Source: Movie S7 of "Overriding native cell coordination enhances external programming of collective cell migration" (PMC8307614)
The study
The authors grow sheets of primary mouse keratinocytes from stencils on fibronectin-coated plastic, vary calcium in the medium to change cadherin-based cell-cell adhesion, apply a direct-current electric field as an external migration cue (electrotaxis), and film how the sheets behave.

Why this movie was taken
Skin cells carry P-cadherin as well as E-cadherin. Here sheets were treated with PCD-1 (50 µg/mL), an antibody that blocks extracellular P-cadherin. Three panels, one sheet each, labelled by calcium level: left 1.0 mM (high, red label), middle 0.3 mM (medium, cyan label), right 0.05 mM (low, green label). Images are greyscale transmitted light (phase contrast is the paper's method for time-lapse movies); there is no fluorescent marker, and the label colours only name conditions. The first 1 h is without field, then 8 h at 2 V/cm along the horizontal axis; a red circle by the clock marks field on. 10 min per frame, 0 to 540 min. Scale bar, where shown, 500 µm.

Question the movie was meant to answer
With P-cadherin blocked, how do the sheets and their edges behave before and during the electric field at each calcium level?

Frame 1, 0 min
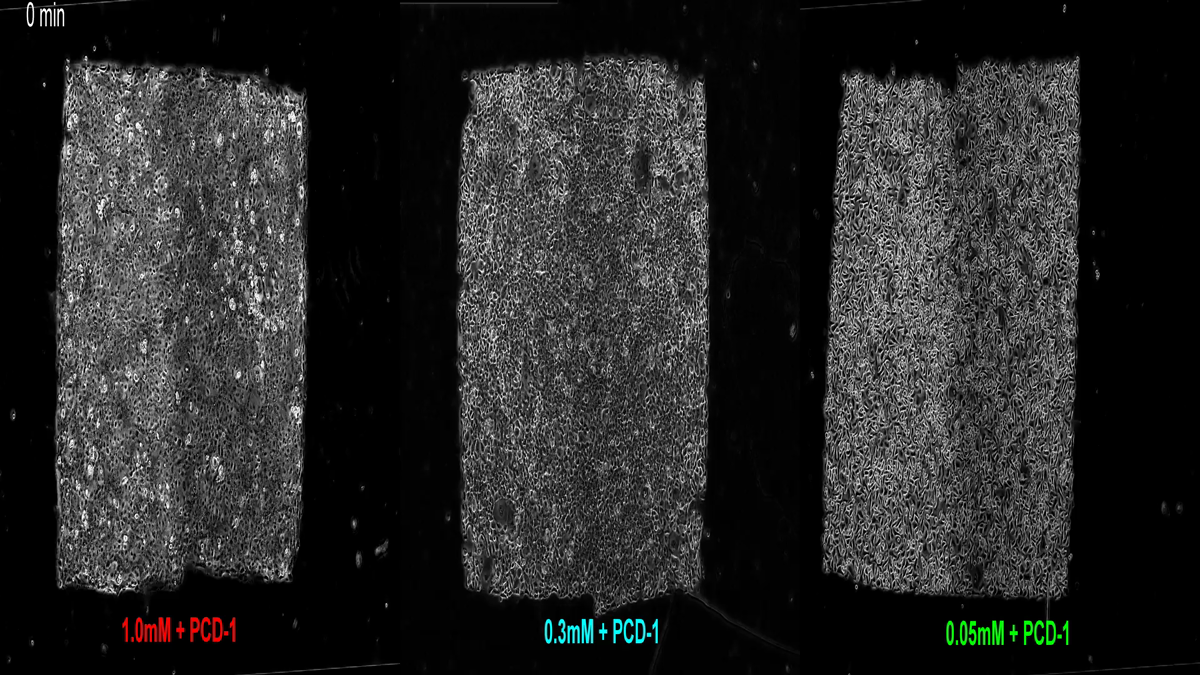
These are three sheets of mouse keratinocytes, whose behaviour depends on a balance between each cell's crawling on fibronectin through integrins and actin-driven protrusions, and its grip on its neighbours. That grip comes from E- and P-cadherin, whose extracellular domains need calcium to stiffen and bind across the junction, so the calcium series should set adhesion from strong to weak. PCD-1 blocks P-cadherin, leaving mainly E-cadherin to hold cells together. Keratinocytes in other work usually migrate toward the cathode, so the coming field will test whether the remaining adhesion lets a sheet follow that cue as a unit, or holds back its edges.

No field is on yet, and all three sheets still keep the stencil's nearly straight borders, with little sign of outgrowth. Calcium already shows in cell packing: at 0.05 mM the cells are slender, individually outlined and variously oriented, with dark gaps between them, as expected when junctions are weak. At 0.3 mM and 1.0 mM they form a more continuous, cobblestone-like layer, suggesting that cohesion survives P-cadherin block, probably through E-cadherin. The bright, rounded cells scattered over the 1.0 mM sheet may be loosely attached, dying or beginning to stratify; phase contrast alone cannot distinguish these.

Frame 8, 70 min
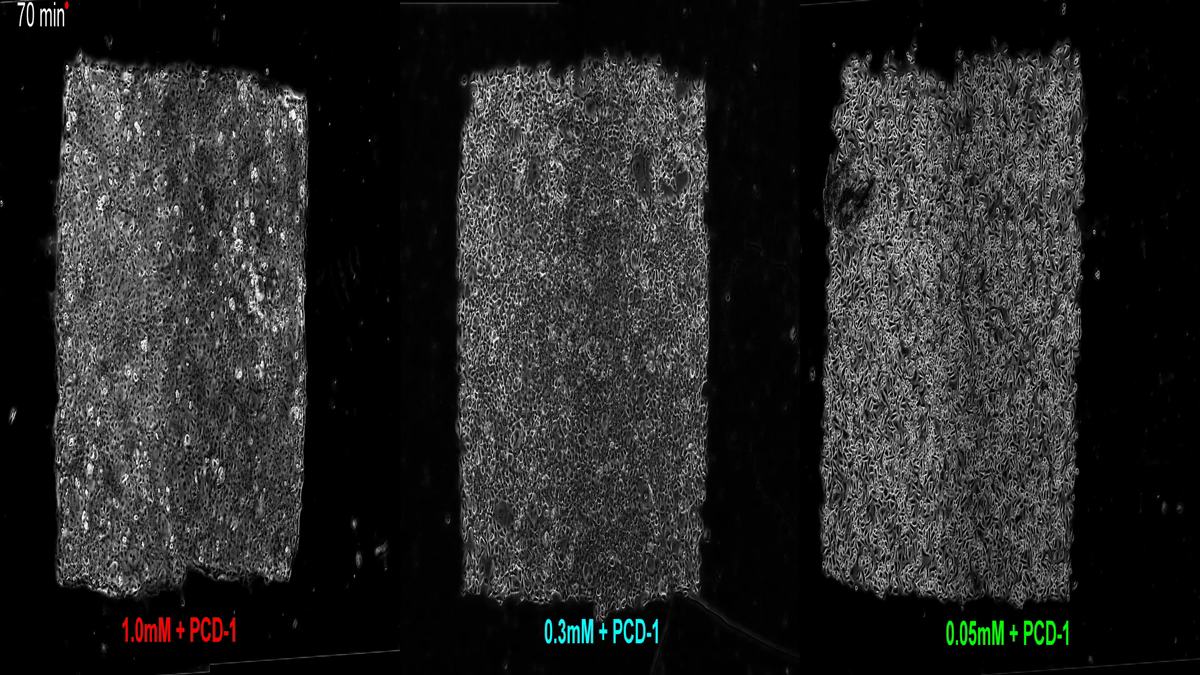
During the field-free hour, the low-calcium cells begin to loosen outward on their own, while the better-adhered sheets mostly hold their shape. At 0.05 mM the border turns from nearly straight to ragged, with single cells or short files poking out, most clearly along the top, and the slender cells inside keep changing arrangement, partly filling the sparse strip down the middle. Weak cadherin grip probably lets each edge cell extend protrusions into free fibronectin with little restraint from neighbours. The 0.3 mM sheet roughens only slightly along its top, and the 1.0 mM sheet barely advances, consistent with remaining E-cadherin holding cells together.

The field has only just come on, and no sheet yet shows a clear shift to one side, so this raggedness predates electrotaxis. The dark patch in the 0.05 mM sheet is probably drifting debris rather than a tear, since it jumps position and leaves intact cells behind.

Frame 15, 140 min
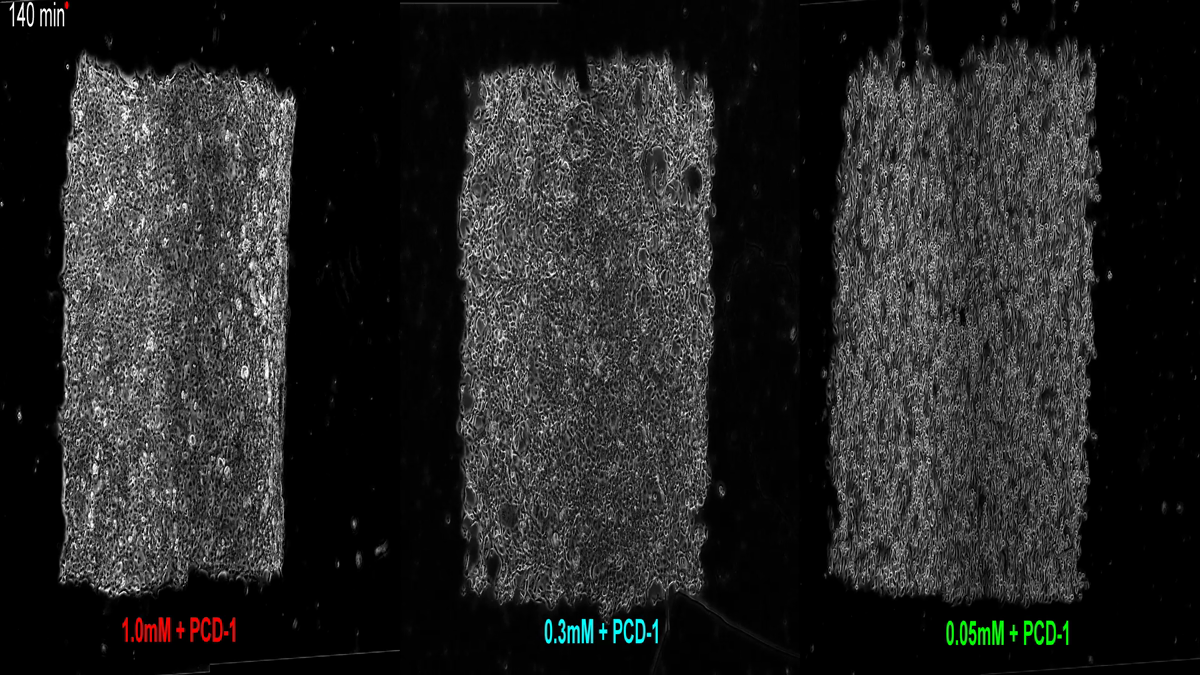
The field now moves and reshapes each sheet according to its adhesion. At 0.05 mM, between 80 and 110 min, the variously oriented slender cells turn to lie mostly across the field axis. Many electrotactic cell types hold this orientation (PMC12193095), probably because signalling re-polarises their actin broadside. The whole sheet migrates right at about 90 µm/h (scale from the study's matching movies). Both borders shift that way, the right one about twice as far, so the cathode is probably on the right.

At 1.0 mM the interior also moves right, at about 50 µm/h, and the left border follows by about 50 µm. The right border instead retracts by roughly 150 µm, its cells becoming narrow, crowded and aligned with the edge, so the sheet is compressed from both sides. Edge contraction or injury could cause this retreat. In companion films at 0.3 mM, fronts still retreat in blebbistatin, and edge cells take up a death dye mainly after retreat has begun, so actomyosin pulling alone is an unlikely cause. P-cadherin block has not freed this edge.

The 0.3 mM sheet is intermediate: its interior moves right at 50 to 65 µm/h and its right border creeps out slightly, but a cleft opens in its top and a thin patch near the right border becomes a small hole, suggesting junctions giving way locally.

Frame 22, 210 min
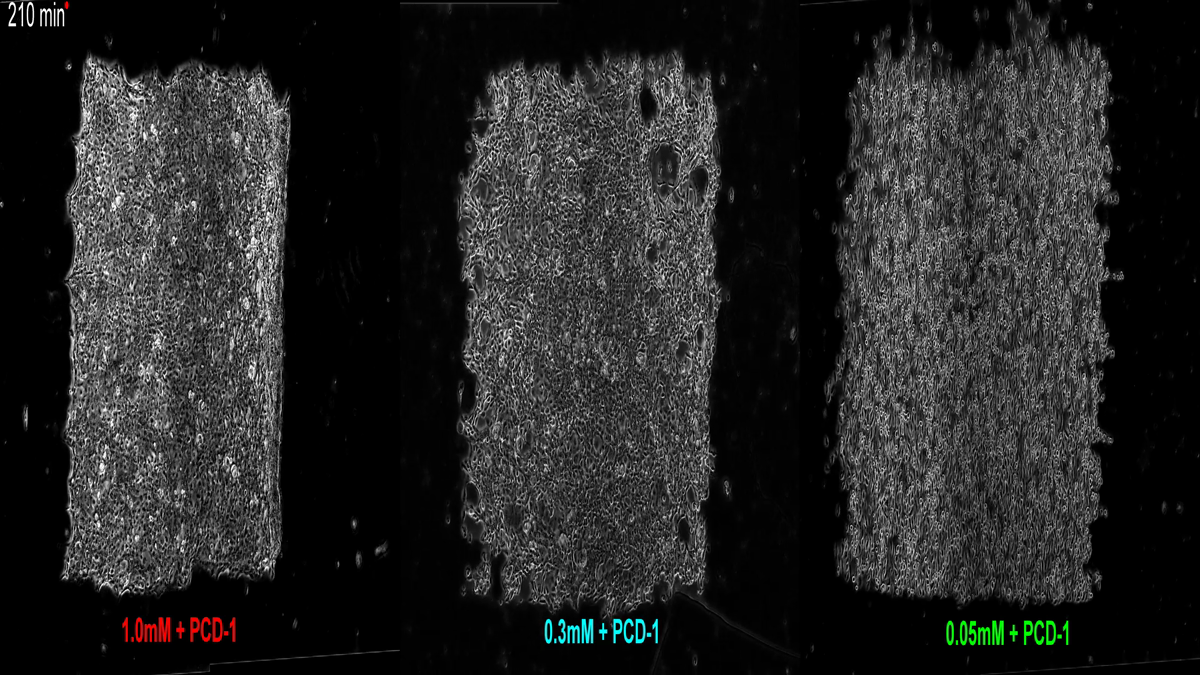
At 0.05 mM, the sheet keeps migrating to the right as loosely coupled cells. Its leading border advances about 110 µm over this interval but its trailing border only about half as far, so the sheet widens while it moves. Cells protrude individually or in small clusters from the leading border, and a few trail behind at the rear, as expected when weak junctions let each cell follow the field by itself.

At 0.3 mM, the interior follows the cue faster than the rear cells do, at about 50 to 60 µm/h against about 30 µm/h. Along the left, trailing border, gaps and notches open just inside strands of cells that stay in place, while holes near the right border appear or enlarge as that border barely advances. Traction is probably overcoming intermediate E-cadherin adhesion locally.

At 1.0 mM, the interior and trailing border keep moving right, the interior at about 50 to 60 µm/h, while the right border still fails to advance and retracts slightly. Cells pack into a dense band behind it, so the interior responds to the field while the cohesive leading edge does not.

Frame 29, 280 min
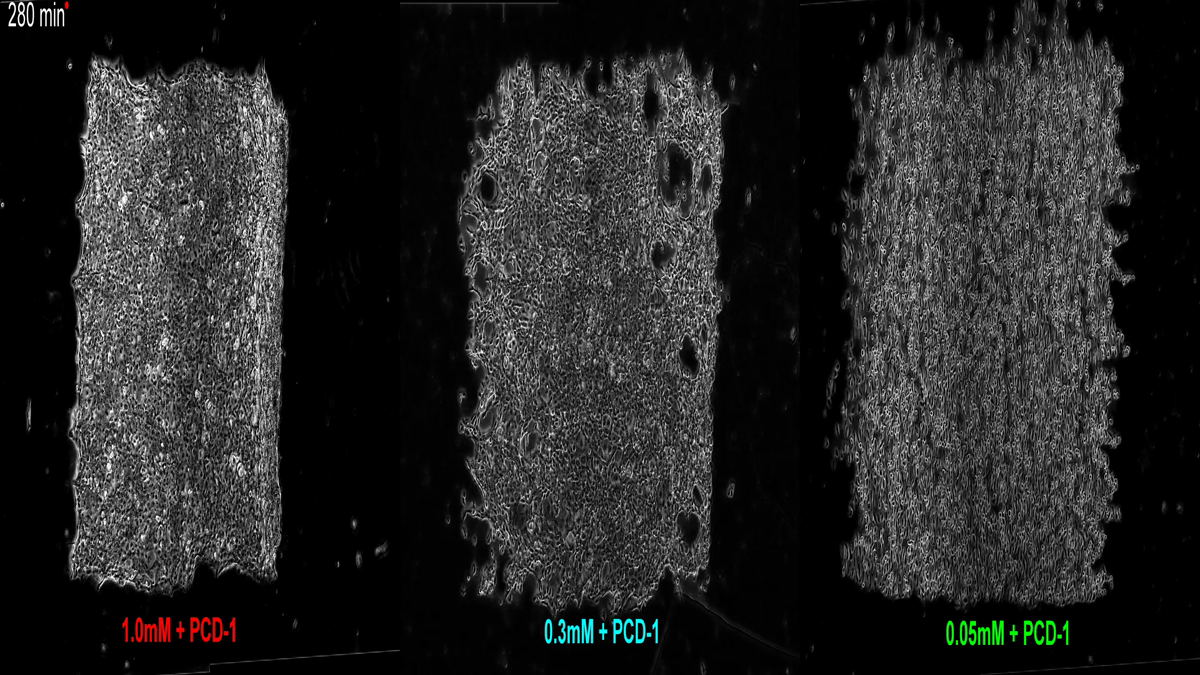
Directed migration continues at 0.05 mM, but the leading border no longer advances evenly. Small groups of cells push further right while their neighbours lag, deepening notches between them, and the trailing border follows with stragglers left behind. Residual contacts may keep these groups together, while weak adhesion lets adjacent groups move at different speeds. Most cells remain elongated across the field axis, so their polarity is sustained.

At 0.3 mM, tearing outpaces border advance. Several holes behind the leading edge enlarge, a new one opens near the trailing border, and the top becomes more notched. Strands at the rear stay put while the cells just inside them separate, supporting a mismatch between the migrating interior and slow edge cells that local junctions cannot withstand.

At 1.0 mM, the trailing border advances in scalloped arcs, but the leading border stays stalled, so the sheet narrows further without tearing. Remaining adhesion, probably E-cadherin, apparently transmits the strain and compacts cells behind the blocked edge.

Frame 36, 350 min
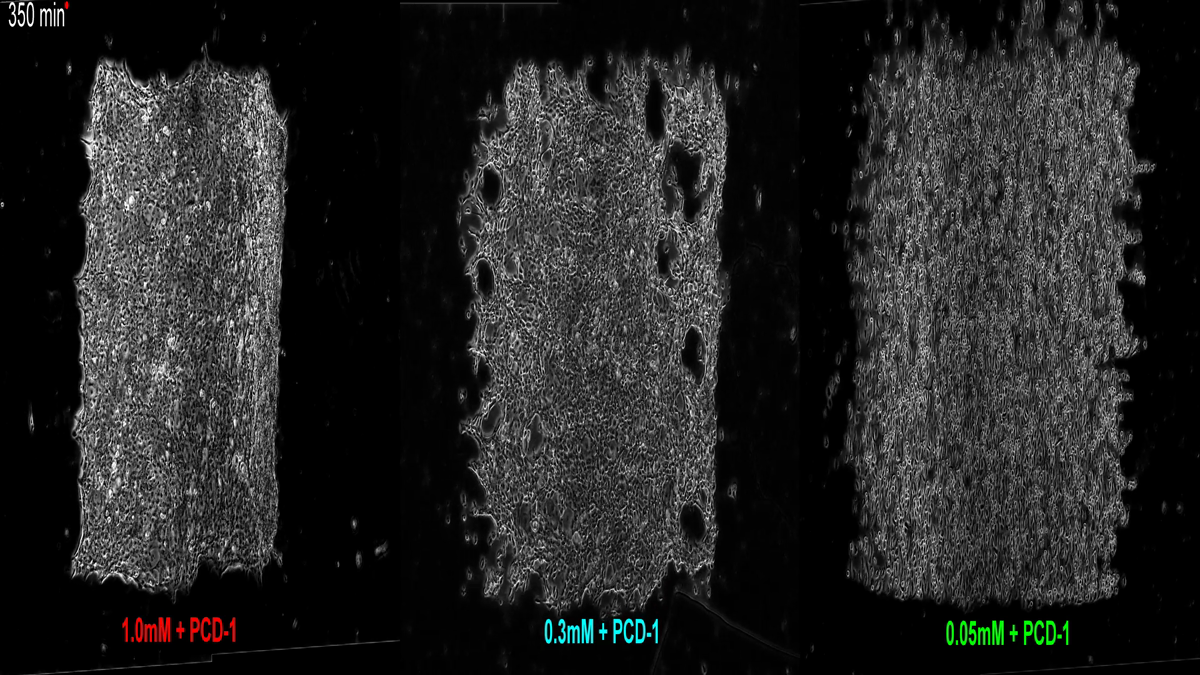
At 0.05 mM, the sheet keeps drifting toward the probable cathode, and its leading front breaks up further. A short file of cells lengthens ahead of the border, a neighbouring cluster stays joined only by a narrow neck, and notches between groups persist or deepen. Leaders probably outrun followers that weak contacts cannot pull along, while stragglers trail at the rear. Cells also disperse further from the top, across the field axis, so weak cohesion permits spreading besides electrotaxis.

At 0.3 mM, tearing continues on both sides, and the total open area grows by roughly half. A trailing-edge notch becomes a rounded hole, leading-side holes enlarge, and the thin septum beside the largest tear gives way, so the small gap there joins it. Single cells crawl inside this tear without bridging it, and the outer strip barely advances. Each lost junction probably loads the next.

At 1.0 mM, the trailing border creeps inward and the top arc deepens, but the leading edge remains stalled and the sheet intact. Cohesion sufficient to resist tearing evidently persists despite PCD-1.

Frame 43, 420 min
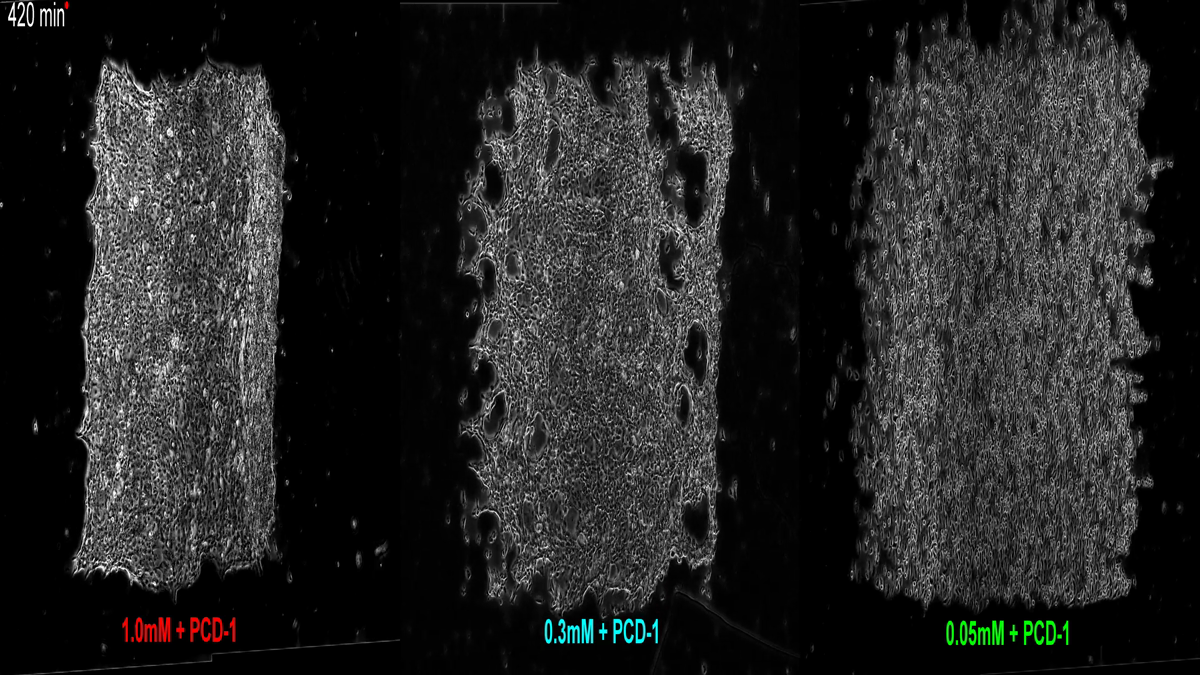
At 0.3 mM, tearing spreads to new places while existing holes persist. Small gaps inside the trailing border enlarge, a slit opens deeper in the upper rear, and a new hole appears behind the lower leading edge. The interior still moves right at about 30 to 35 µm/h, while cells near both side borders move at only about 20 µm/h. At the rear, the interior is therefore pulling away from cells that follow too slowly. On the leading side, slow edge cells and uneven movement behind them probably load the same weak junctions. Some cell bridges persist, so adhesion fails locally.

At 1.0 mM, bright interior cells and the trailing border shift slightly rightward while the leading border stays put or slips back a little, and the dense band behind it sharpens. This directly supports an interior that responds to the field but is compressed against a cohesive, stalled edge.

At 0.05 mM, both borders keep advancing. The leading cell groups move forward but remain separated by notches, while gaps widen among the trailing cells, which move more slowly than those in front, as expected for weakly coupled, individually steered cells.

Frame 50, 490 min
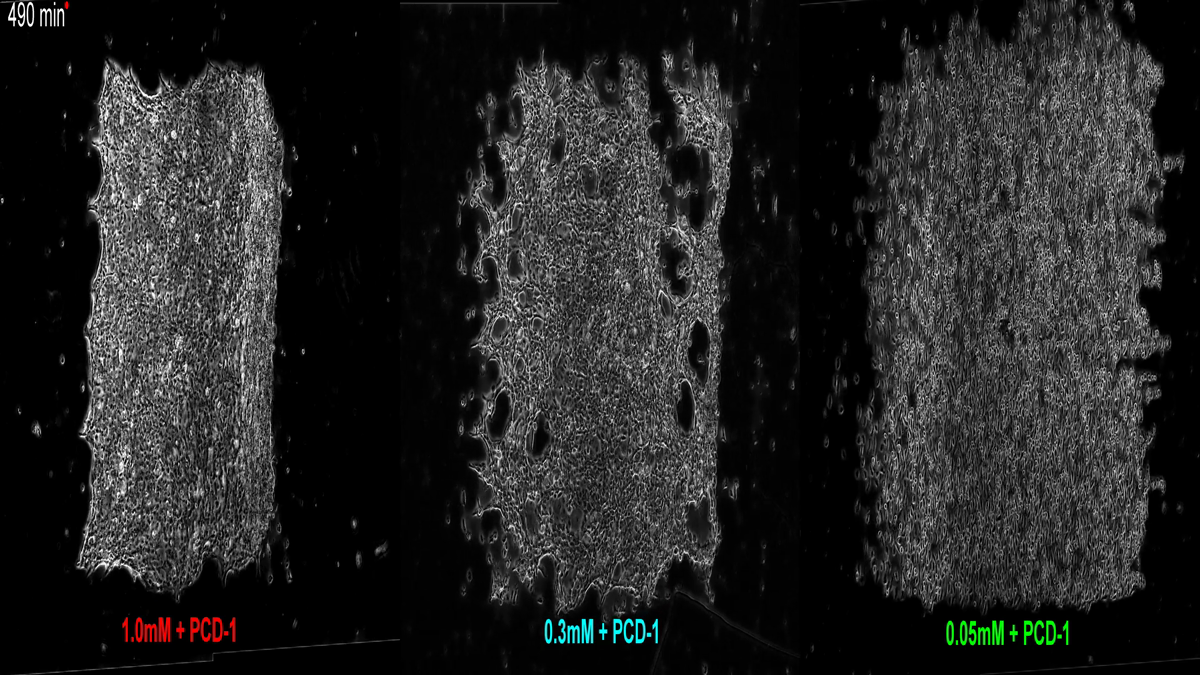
At 0.05 mM, the cells keep converting the field cue into steady displacement, with both borders shifting further right. The leading cell groups advance with the same notches between them, so neighbouring groups are now moving at similar speeds. Several rear stragglers barely move as the sheet leaves them behind. A small gap opens among the interior cells and persists, probably because weakly joined neighbours separate faster than others fill the space.

At 0.3 mM, damage continues unevenly. A small trailing-side gap opens into a clear hole, and tears around the upper leading corner widen, leaving its outer strip held by fewer bridges. In the upper rear, the last thin cell process closing off a hole breaks, so that hole opens to the outside. The lower leading-side hole holds its size, so no cells close it, but it does not spread either.

At 1.0 mM, the trailing border creeps inward, more scalloped, while the leading edge remains stalled. The interior has slowed to about 25 µm/h, and a few cells separate from the lower leading corner. With no internal tear even now, remaining adhesion, probably E-cadherin, still bears the strain despite PCD-1.

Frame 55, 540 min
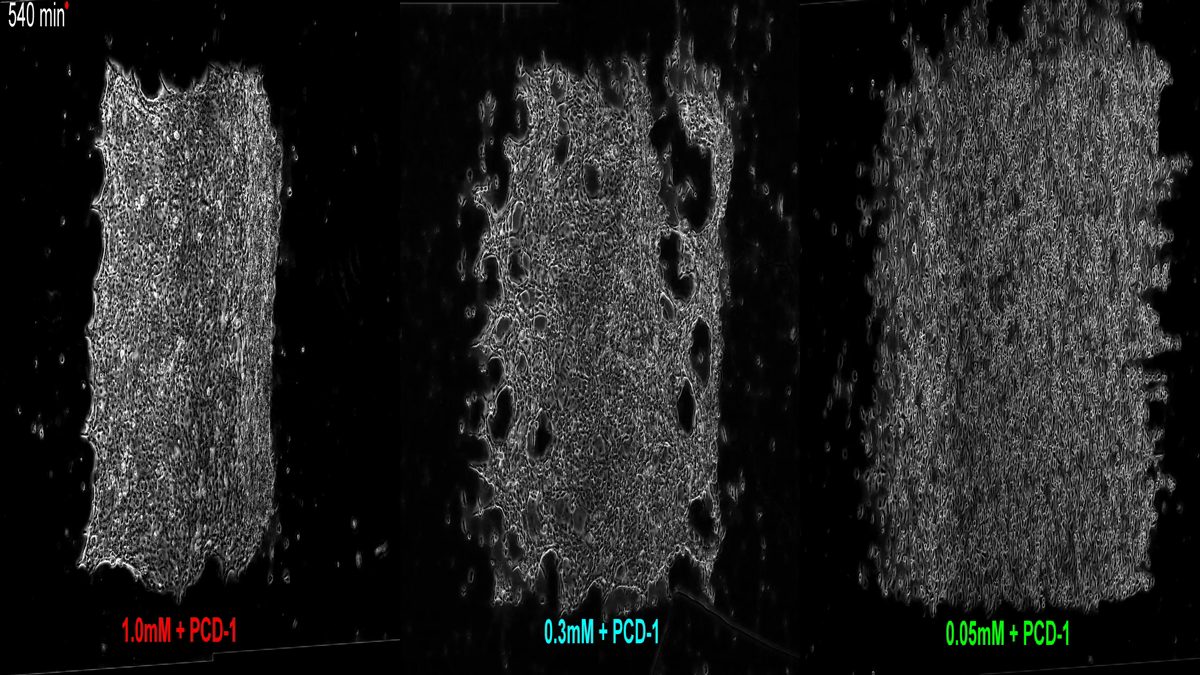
The three adhesion regimes persist to the end of the field. At 0.3 mM, small failures are joining up. Gaps in the upper leading side merge into one long tear, leaving the outer strip attached by a thin band. In the upper rear, the strand beside the opened hole breaks further into separate clusters. A thin patch in the upper interior becomes a clear hole, while the lower leading-side hole stays open at a similar size. Each lost junction probably shifts load onto its neighbours.

At 0.05 mM, both borders keep moving right, with short files of cells projecting from the front. The interior gap shrinks while another sparse patch forms nearby, so weakly coupled cells can exchange places and refill space without tears spreading.

At 1.0 mM, the sheet barely changes: its interior creeps right at about 20 µm/h and stays intact, and its leading edge stays stalled. P-cadherin block alone therefore did not release this edge, and the remaining adhesion, probably E-cadherin, suffices to hold the sheet together.

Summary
Keratinocytes crawl by integrin-based traction while cadherins tie them to their neighbours. This calcium series changes how far each cell can follow the field independently. Before the field (0 to 60 min), all sheets mostly held their shape, with the 0.05 mM border becoming most ragged. Within about 40 min of field onset the interiors of all three sheets moved rightward, the probable cathode side, at about 90 µm/h at 0.05 mM and 50 to 65 µm/h at 0.3 and 1.0 mM. By 140 min the 0.05 mM cells had turned across the field axis and both their borders had shifted right. The front later split into groups and stragglers were left behind. At 1.0 mM the right border retracted about 150 µm by 140 min, then stalled and slipped back slightly. The left border kept moving in, so cells packed behind the stalled edge, and the interior slowed to about 20 µm/h. At 0.3 mM the interior outran slow edge strips: gaps opened from 140 to 210 min, enlarged through the rest of the field and partly merged by 540 min. E-cadherin is the likely remaining linker, but no label shows it.

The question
Partly answered. With P-cadherin blocked, behaviour still depends on calcium. Before the field there is little directed movement (0 and 70 min). In the field, the 1.0 mM sheet stays essentially intact while its leading edge retracts and stalls and its rear advances (140 to 540 min). The 0.3 mM sheet tears inside both side borders while its outer strips barely move (280, 420, 540 min). The 0.05 mM sheet advances at both borders as loosely joined cells (140 to 540 min). What PCD-1 itself changed is less sure, as there is one sheet per condition and no proof of complete block. This movie has no untreated sheets, but an untreated companion movie shows the same calcium ranking, including retraction at 1.0 mM. Its 0.3 mM sheet tears only at the rear, with no lasting leading-side holes. In the companion E-cadherin block, the 0.3 mM front advances about 700 µm, against about 100 µm here, supporting E-cadherin as the main restraint.

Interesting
1. At 0.3 mM, most tears form in bands just inside the side borders, while the centre stays largely intact. The interior moves faster than the rear strip. In MDCK sheets, too, edges move more slowly than the bulk in a field (PMC10925272). Edge cells may grip the substrate more firmly or sense the field less. The pattern is clear, the cause uncertain. Traction-force and E-cadherin imaging, or trimming the edge before field onset, would test this.

2. The 1.0 mM sheet loses roughly a quarter of its width without an internal tear, against less than a tenth in the untreated companion sheet. Its cells may become taller, stratify, be extruded or die. The narrowing is certain; the fate of the cells is not. Nuclear labelling with confocal sections, cell counts and a death dye would distinguish these. A companion 0.3 mM sheet still narrows in blebbistatin, so myosin contraction is not the obvious cause, but this needs testing at 1.0 mM.

3. At 0.05 mM, cells spread far from the top border but hardly from the bottom, although both lie parallel to the field. A density difference, medium flow or a tilted field could bias cells crawling along their long axes. The untreated 0.05 mM sheet shows a weaker bias the same way, so the chamber may contribute. Replicates with the chamber rotated, the field reversed or flow stopped would test it.

